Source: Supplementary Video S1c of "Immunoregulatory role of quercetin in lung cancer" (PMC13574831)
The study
The authors test what quercetin, a plant flavonoid, does to lung cancer cells in culture, in mice and in lung slices. One of the culture tests is a scratch (wound healing) assay on two human lung cancer lines, A549 (adenocarcinoma) and H520 (squamous cell carcinoma), with or without 50 µM quercetin.

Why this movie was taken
It is one of three repeats of the A549 control condition, with no quercetin; the paper describes controls both as DMSO vehicle and as untreated, so which applies here is unsure. Cells were seeded in a 24-well plate, grown for 24 h, treated with mitomycin C for 1 h, scratched with a 100 µl pipette tip, washed with PBS and filmed at once. Single panel, phase contrast, no fluorescent marker: the smooth grey band is the scratch, with the cell layer on both sides. One image every 20 min for 20 h (61 frames). No clock or scale bar is visible.

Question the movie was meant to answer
Without quercetin, how do the cells and the edges of the scratch behave over 20 h, as a baseline for comparison with treated cells?

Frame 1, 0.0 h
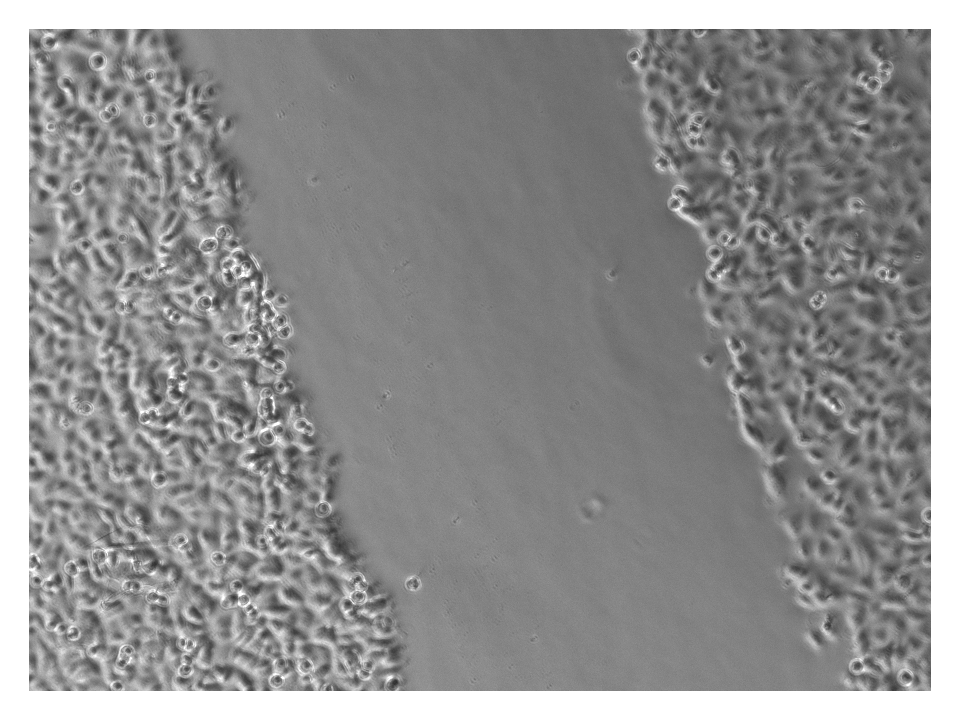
A549 cells, a human lung adenocarcinoma line, form a crowded epithelial sheet here, held to the plastic by integrin adhesions and to each other by cell junctions. In other scratched epithelia, losing neighbours on one side frees border cells to polarise: Rac-driven actin assembly pushes lamellipodia over the bare substrate, new adhesions give grip, myosin pulls the cell body forward, and rows behind follow. A549 cells are only partly cohesive, so cells may also leave the front singly. Mitomycin C crosslinks DNA and should block most division, so closure would report mainly spreading and migration. This control sets the pace against which quercetin will be judged.

The sheet has just been wounded and the repair response is not yet visible. The scratch is almost clear of cells, and both margins are ragged, with no broad, flat lamellipodia reaching into it. Rounded, phase-bright cells gather along the margins, especially in the close-up, and also dot the sheet; those at the margin were probably torn loose or retracted by the tip, while others could be dying, loosely attached or in mitosis, which one frame cannot separate. Behind them, the tightly packed cells are a reserve that could spread once space opens.

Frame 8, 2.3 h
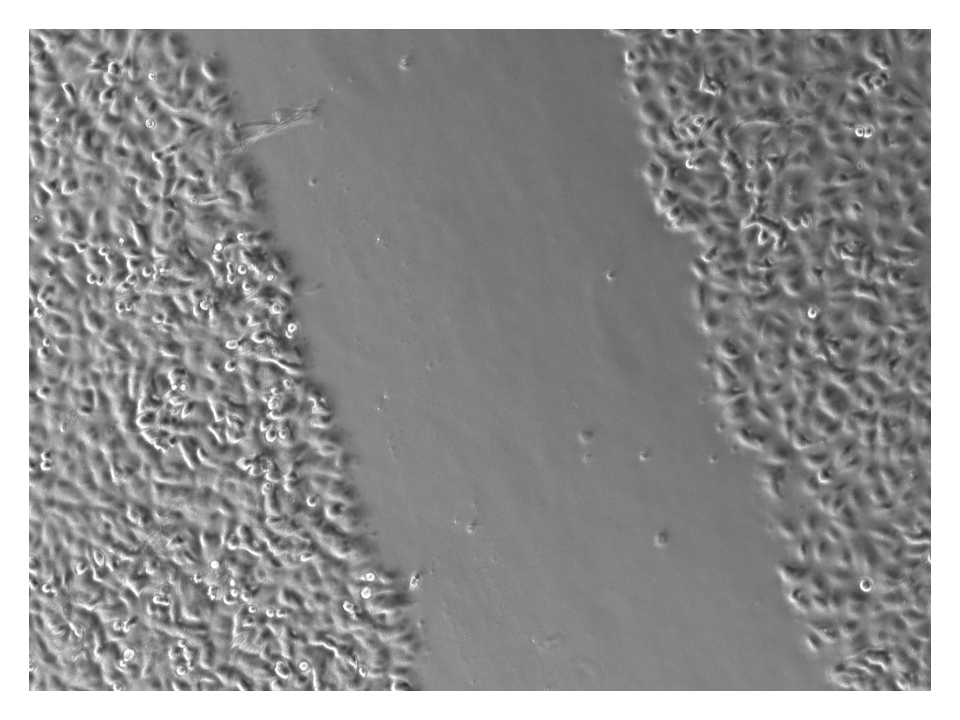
The border cells have begun to repair the wound: the near margin creeps into the gap by nearly a cell width and the far one by about a third of that, while the rows behind stay packed against them with no holes opening, so each sheet moves as a continuous front. On the margin shown close up, cells now lie stretched toward the bare plastic, as expected if Rac-driven protrusion and new integrin adhesions have polarised them; thin lamellipodia are hard to resolve here. No cell has clearly left the front alone.

Mitomycin C has not stopped all division. In both sheets at least five cells round up and appear as two touching daughters one image, or 20 min, later, between 1.7 and 2.3 h; one near-sheet pair has flattened again by 2.3 h. These cells were probably already past S phase when treated.

The crowds of rounded cells along the margins have thinned, mostly by 1.3 h. Many probably re-attached and spread, which favours temporary retraction by the tip, though some may have detached, and a focus shift makes their apparent shrinkage unreliable. The fibrous strand now touching one margin drifted in and is not a cell protrusion. Early closure thus probably combines re-spreading of damaged border cells with the first true migration.

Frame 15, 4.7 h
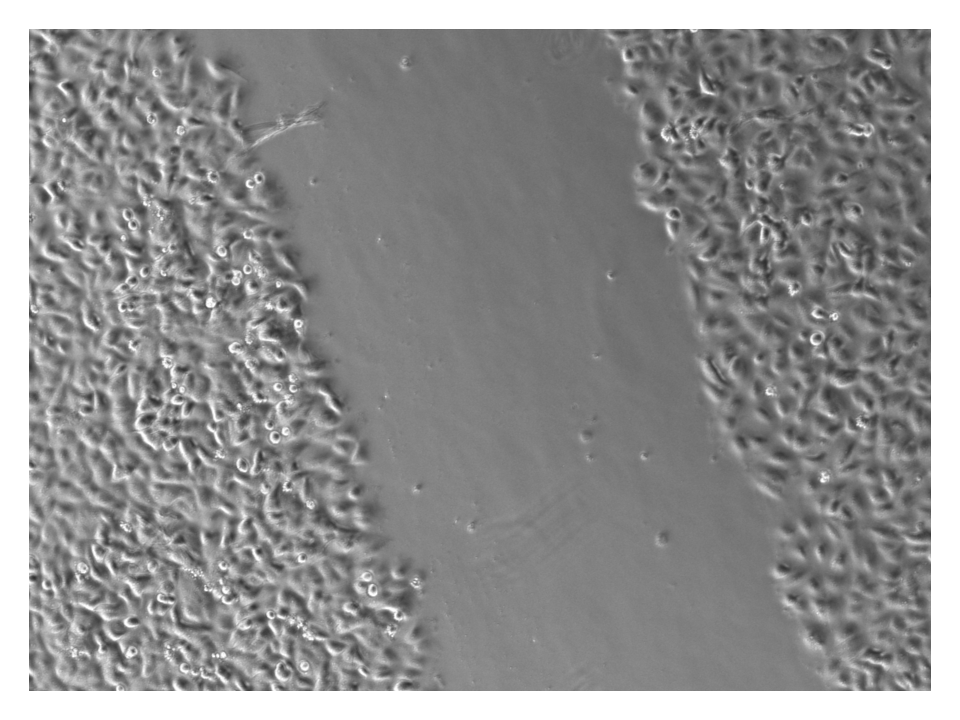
Both fronts keep advancing slowly, the near one by about half a cell width and the far one by less, and most of the gap stays open. Border cells are now more stretched, many pointing into the gap, while rows behind stay close and no cell clearly escapes alone. This fits collective crawling with cell contacts kept, probably driven by lamellipodia too thin to resolve here. Most closure is now probably migration, because the largest crowds of tip-displaced cells had already thinned.

A few cells still divide. A far-sheet cell that was round at 2.3 h is a pair at 2.7 h; inside the near sheet, an elongated cell rounds up by 3.0 h and is a pair by 3.3 h; near the margin, one round cell at 4.3 h is two at 4.7 h. Mitotic rounding followed by cleavage is the likeliest reading. Cells already in G2 may have escaped mitomycin C, or the block was incomplete. With so few divisions, closure should still mainly reflect movement, but not purely.

Other cells go a different way: from about 3 h, a few in both sheets break into clusters of small bright bodies instead of two daughters. This looks like the first apoptotic blebbing, though without a death marker that is a guess.

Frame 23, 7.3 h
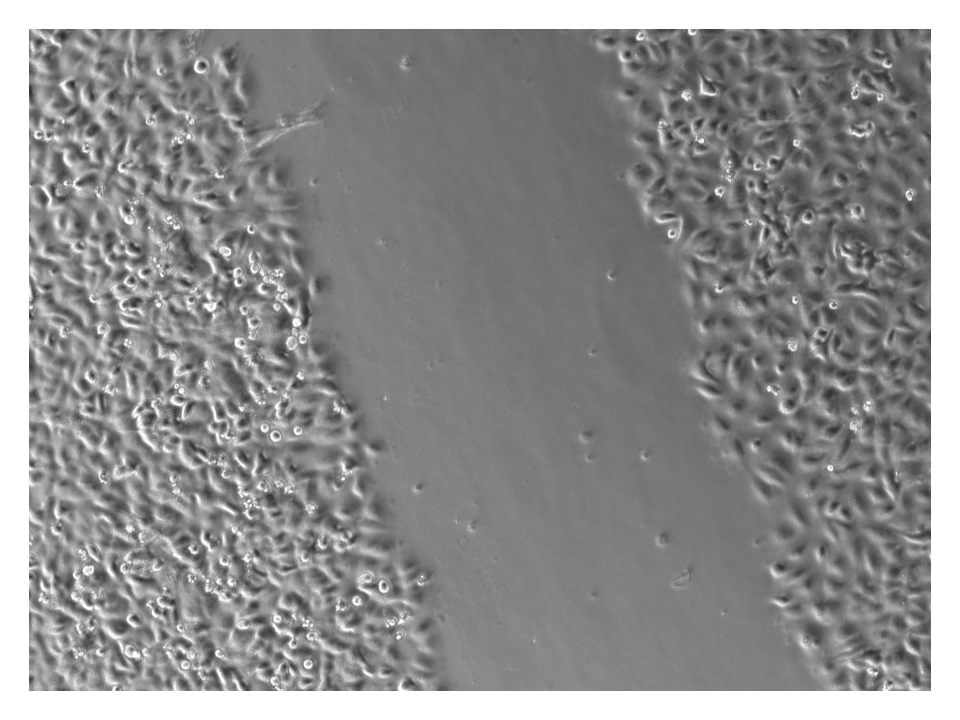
Both fronts keep crawling inward as connected sheets, still by about half a cell width or less in most places, so closure is slow and continuous. On the close-up margin, one pointed border cell juts ahead by 5.7 h but then hardly advances while its neighbours fill in beside it. This resembles a brief leader whose cell contacts hold it to the group, though weak grip could also stall it.

Division reaches the wound edge itself. A stretched border cell near the fibrous strand rounds up at 5.7 h and is two cells at 6.0 h; by 7.0 h both daughters have spread and sit at the edge again. A neighbour has rounded up in the same way by 7.3 h. Mitosis thus costs the front one cell's grip for only about an hour.

The larger change is cell loss behind the fronts. Clusters of small, bright bodies multiply in both sheets; near the margin, a cell already round at 5.0 h has broken into such fragments by 7.0 h. This looks like apoptotic blebbing, perhaps from mitomycin C damage or scraping, though without a death marker that is a guess. Other cells stay round from 4.7 to 7.3 h, rather long for normal mitosis, so they may be arrested, dying or poorly attached. No lasting holes open, so neighbours probably spread beneath or around the dying cells. This baseline therefore includes death without quercetin.

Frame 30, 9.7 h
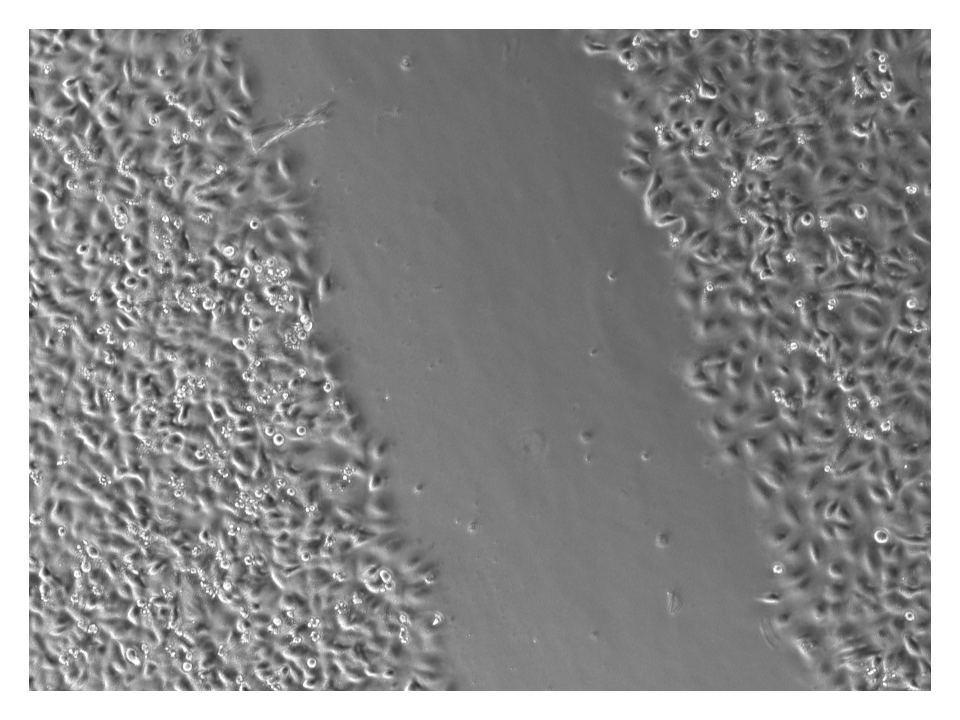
Both epithelial fronts keep crawling inward as connected sheets, but gain only a fraction of a cell width over most of their length. At a few points on the far margin, pointed border cells reach slightly ahead, yet none clearly breaks free. One border cell beside the crowded near margin lies along the edge rather than into the gap, so not every free-edge cell is steering forward. Uneven polarity, grip or pull from neighbours could limit the pace; the movie cannot separate these.

Some cells still complete mitosis: the cell that had rounded beside the near edge is two by 7.7 h, and another inside the near sheet, round at 7.7 h, is a pair by 8.0 h. In the far sheet, a stretched cell rounds up from 9.3 h and is a smooth ball at 9.7 h, as in mitosis, with no cleavage yet.

Cell death probably continues to build up, as more clusters of small, bright bodies appear in both sheets. Near the close-up margin, a stretched cell rounds up at 9.0 h, is still whole at 9.3 h and lies in fragments by 9.7 h, a speed that fits apoptosis, so rounding does not always lead to division. Three round cells nearby stay whole throughout, favouring arrest or poor attachment over normal division. No lasting holes appear, so surviving neighbours probably keep the sheet covered.

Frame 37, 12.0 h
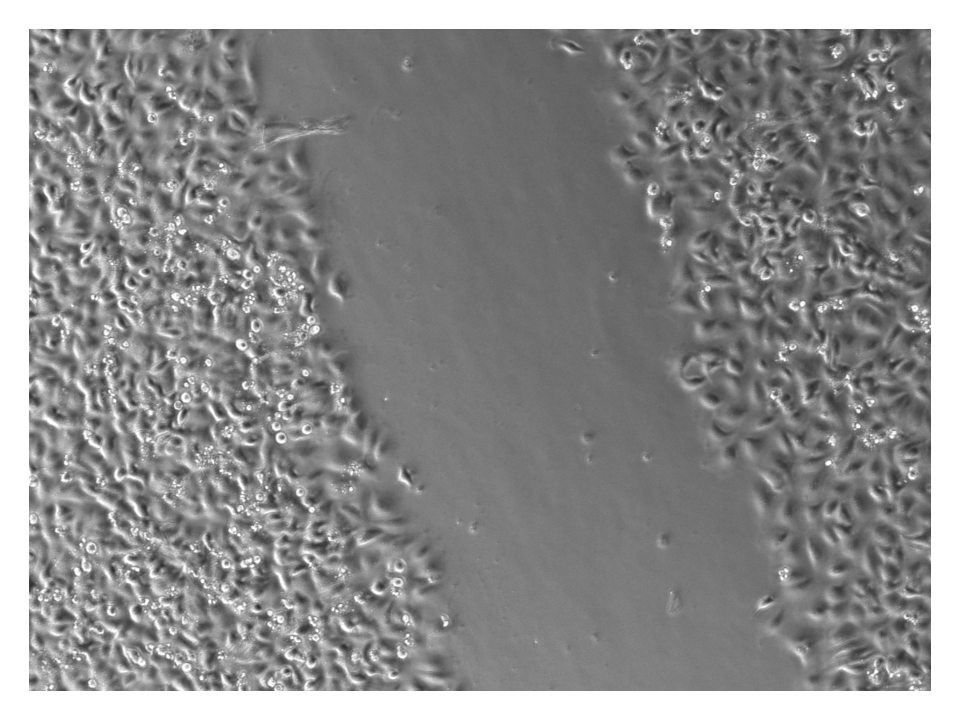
Both fronts still crawl inward slowly as mostly connected sheets, but a few border cells now move ahead of their neighbours. In the lower half of the near margin, one advances by about a cell length to lead the edge. The cell that earlier lay along this margin now broadens toward the bare plastic, so its poor steering was temporary. At one end of the far margin, an elongated cell looks almost separate from the front, the best candidate so far for single-cell escape, although a thin tether could be invisible here. Uneven polarity or local weakening of cell junctions could produce this.

Part of the far edge works against closure: from 11.3 h stretched border cells there give way to rounded, bright ones, suggesting lost grip, death or mitosis. Lower on the same edge, a cell that had been round since 9.0 h has broken into several bright pieces by 11.0 h, so death reaches the front row too.

The newly rounded far-sheet cell does divide: it is a touching pair at 10.0 h, and both daughters have flattened back into the sheet by about 11 h. The three round cells behind the near margin persist instead, making normal division still less likely for them. Fragment clusters also persist and spread, so death probably continues alongside migration.

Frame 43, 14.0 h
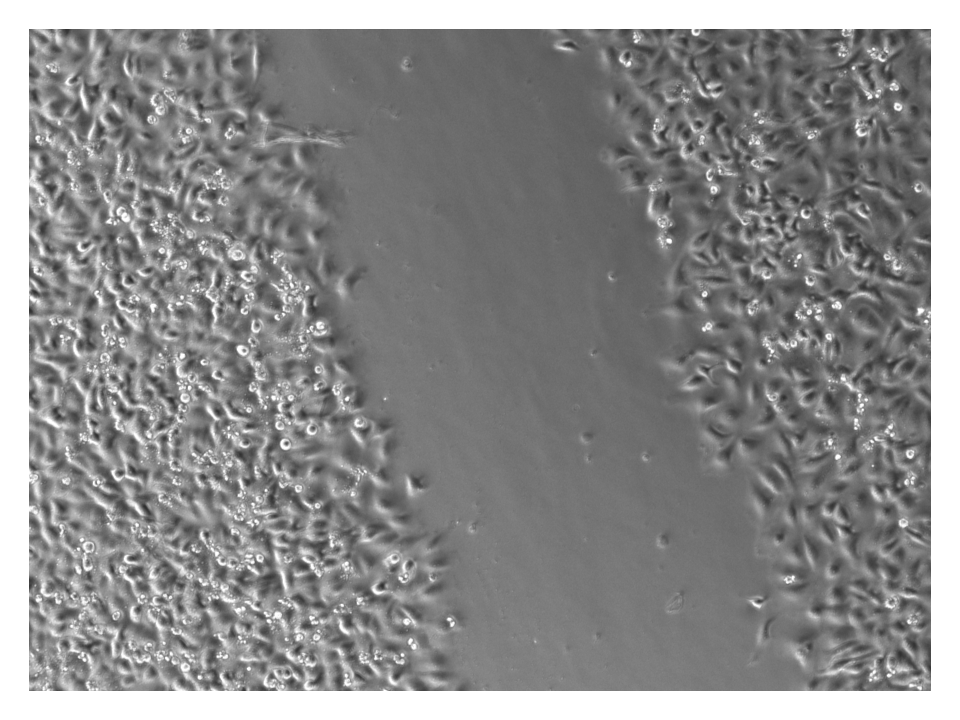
Both fronts still crawl as mostly connected sheets. The near margin gains up to about a cell width, most clearly where border cells flatten and spread beside the fibrous strand. The cell that once lay along this edge now fans out toward the bare plastic, consistent with a broad lamellipodium and restored polarity. The leader lower down barely advances while neighbours stay close behind, so it again looks held back by cell contacts or weak grip.

The best candidate for escape, the elongated cell at one end of the far margin, hardly moves in 2 h, which weakens that reading: separation, if real, is not producing fast migration. At the opposite end of that margin, another elongated cell now extends from the edge, mostly along it, perhaps beginning to loosen from the sheet.

Rounded cells persist at the far edge, as do at least two behind the near margin. By 14.0 h a cell close to the near front has newly rounded, through mitosis, lost grip or early death. Fragment clusters remain without lasting holes opening.

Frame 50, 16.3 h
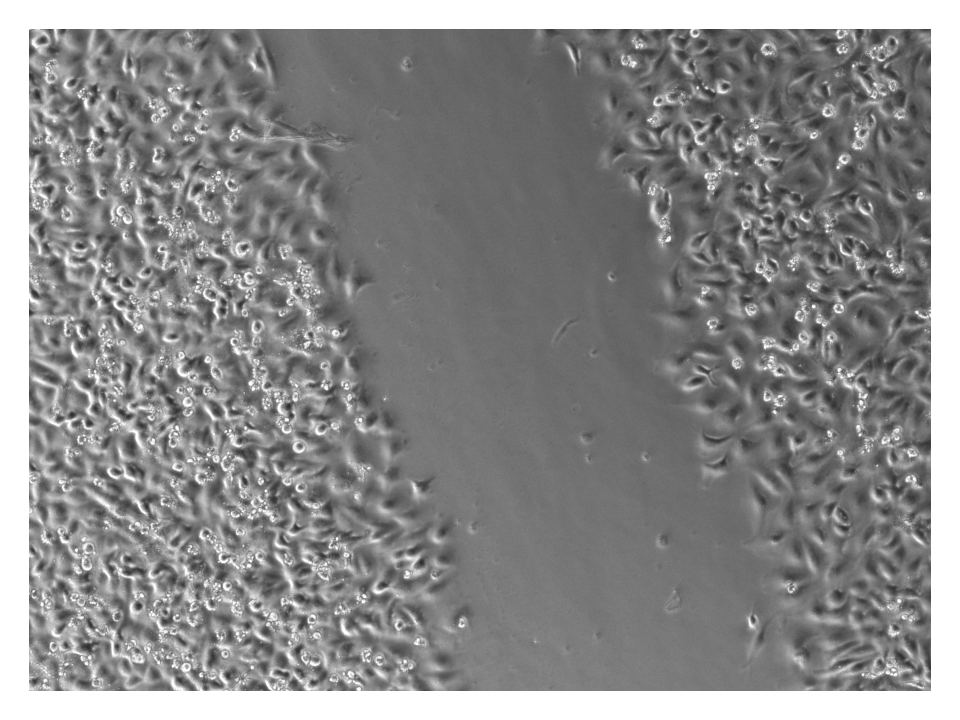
Both fronts keep closing at close to the pace held since about 5 h: together they cover roughly a quarter of a cell width per hour, so each edge gains only a fraction of a cell width here and wide bare plastic remains. The steadiness argues against a late collapse of motility, although incomplete grip, crowding or drug stress could all keep the pace low. The fan-shaped near-margin cell becomes more sharply pointed but stays beside its neighbours, and the lower leader moves only about as far as the front around it. Behind them, two rounded cells shift toward the gap by about their own diameter, so the following rows probably still creep forward and carry them along.

The candidate escapee on the far margin swings from lying across the gap to lying along the edge by about 15.3 h, which argues against directed escape. The elongated cell at the opposite end also gains little. A slender body in the open gap drifts too quickly to be a crawling cell and is probably debris.

The cell that had newly rounded near the near front by 14.0 h turns knobbly and breaks into small bodies by about 15.3 h, which fits apoptosis better than mitosis. The older round cells show no cleavage over the same time, favouring arrest or poor grip. Fragments persist, but a focus change around 16.3 h makes the size of any increase uncertain.

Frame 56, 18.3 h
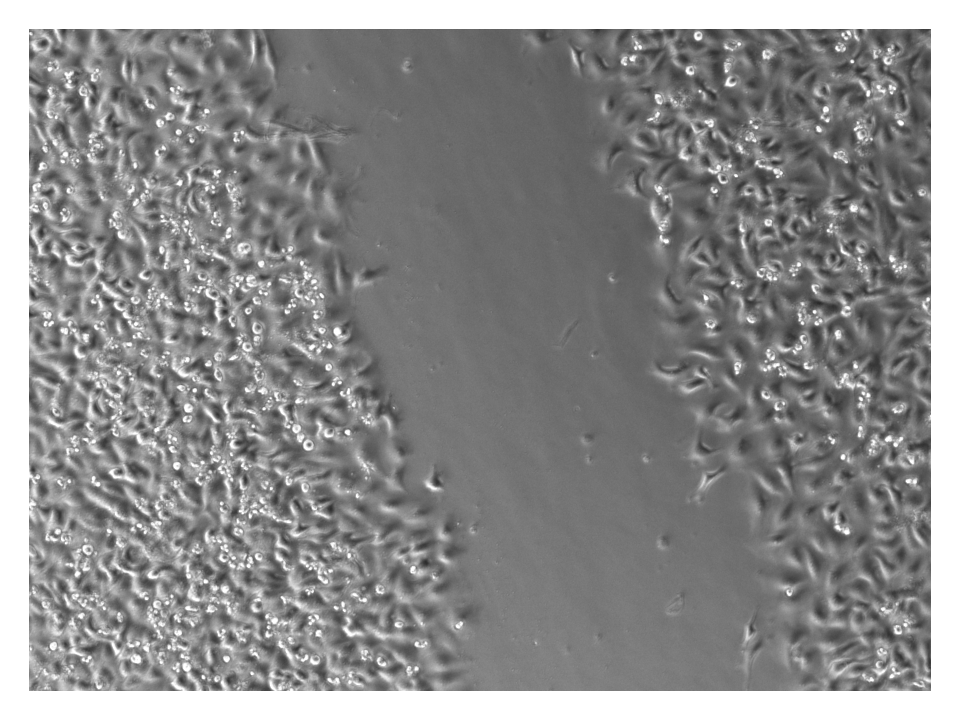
Both fronts go on closing at much the same slow pace, each by less than half a cell width in these 2 h, and wide bare plastic remains. Border cells therefore still turn protrusion into net advance, only slowly. The leader low on the near margin becomes compact and bright from about 17.0 h, yet covers around three-quarters of a cell width, more than the front behind it, and now stands clear of the edge with no visible contact. It has probably given up some spread adhesions and its cell contacts while still crawling, although a very thin tether could be missed. The fan-shaped near-margin cell narrows and points farther into the gap without clearly detaching.

On the far margin, one cell sends a long process obliquely toward the gap from about 17.3 h. Near the lower end, a compact cell and an elongated one lie end to end in front of the sheet, stretched along the edge rather than into the gap. The opposite candidate escapee stays beside the sheet, further weakening directed escape.

The two rounded cells behind the near front persist without visible cleavage. Bright bodies seem to surge throughout both sheets at 18.3 h, but a focus change explains this better than a sudden wave of death.

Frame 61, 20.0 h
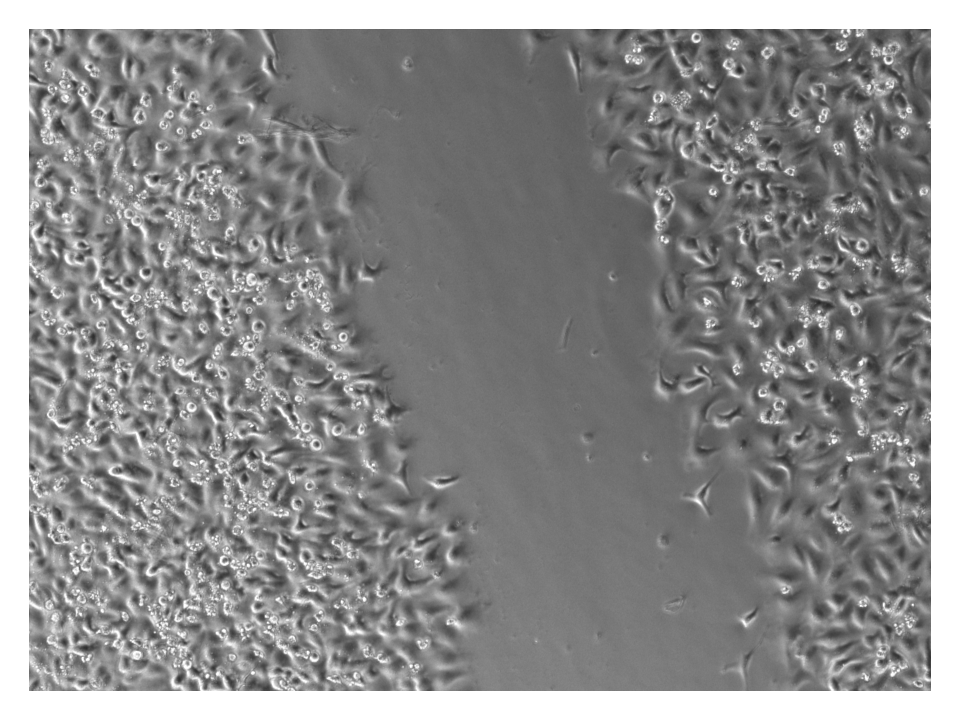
After 20 h without quercetin, the sheets have narrowed the wound by about a third but left wide bare plastic. Over this last stretch each front still gains a fraction of a cell width, so closure is slow rather than finished. Loosening at the edges is now plain. The compact near-margin leader re-spreads by about 19.3 h into a spindle lying across the edge with bare plastic visible behind it. The fan-shaped cell above shortens its leading tip, while cells beside the fibrous strand stretch slightly farther inward.

On the far margin, the cell with the oblique process becomes three-pronged by about 19.7 h and keeps at most a thin process toward the sheet, suggesting competing protrusions rather than one stable front. At the lower end, the compact and elongated cells that lay end to end move apart by about 19.0 h; both outlines are visible beforehand and neither rounds up, so these are touching cells parting and not a division. The lower one also becomes multi-pronged. All these cells are motile but none heads quickly into the gap.

Rounded cells and fragments persist, while their brightness flickers with focus, so no death surge is supported. This baseline therefore combines slow, mostly collective migration, late loosening at the edges and background death.

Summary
A549 cells repair the scratch as two partly cohesive sheets: border cells freed on one side crawl onto bare plastic, probably by actin-driven protrusion and new adhesions, while rows behind follow and keep the layer covered. The gap narrows by about a third in 20 h. Closure is fastest in the first 1–2 h, when rounded margin cells re-spread or detach, and from about 5 h it runs at a nearly steady pace to the end, roughly a quarter of a cell width per hour for both fronts together. Advance stays mostly collective. From about 10–12 h leaders and loosely attached cells appear, and by 20 h spindle and three-pronged cells stand clear of the edges, without fast escape. Behind the fronts, two fates follow rounding. At least a dozen cells divide between about 1.7 and 10 h, most of them by 4.7 h, one at the wound edge itself; no clear division was found later. From about 3 h other cells break into bright fragments, probably by apoptosis, and these clusters multiply in both sheets to the end.

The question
Without quercetin, both edges advance slowly and mostly as connected sheets, and the wound stays open at 20 h. The 0.0, 4.7, 12.0, 16.3 and 20.0 h frames show progressive narrowing; the 12.0 to 20.0 h frames show leaders and late loosening of border cells. The movie answers clearly how this control's edges behave, but only partly serves as a baseline. The other two A549 control repeats close about half of their starting gap, so this one is the slowest in proportion; starting widths differ between repeats, and percent closure depends on them. The three treated A549 repeats, measured the same way, close about 20 to 40%, overlapping this control, so it cannot carry the comparison alone. The vehicle is uncertain, there is no scale bar for speeds, and cell death and early divisions mix with migration.

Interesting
The two fronts advance unequally: the near margin, backed by the more crowded sheet, gains about four cell widths and the far one about two, while fixed specks in the gap rule out stage drift. Crowding may push or supply cells; tip damage could instead slow the other side. I am sure of the asymmetry, not its cause. Seeding graded densities and tracking cells would test it.

Divisions cluster early, and later rounding tends to end in fragments or in cells that stay round for hours. This fits mitomycin C, which crosslinks DNA and lowers the number of active replication forks in S phase (PMC4278321): cells already past S phase could finish mitosis while the rest arrest or die. It is a guess, since late divisions could hide among the debris. A cell-cycle reporter, with and without mitomycin C, would test it.

Border cells become spindle-shaped or multi-pronged late (16.3 to 20.0 h). This could mean weakening junctions, partial epithelial–mesenchymal transition or merely thinning at the edge. The shapes are clear; the mechanism is a guess. Staining E-cadherin and vimentin, with live junction imaging, would separate these.

Fragmented cells accumulate without lasting holes. Neighbours may spread beneath dying cells, or debris may simply settle on an intact layer. Caspase-3/7 and membrane dyes would test death and coverage.

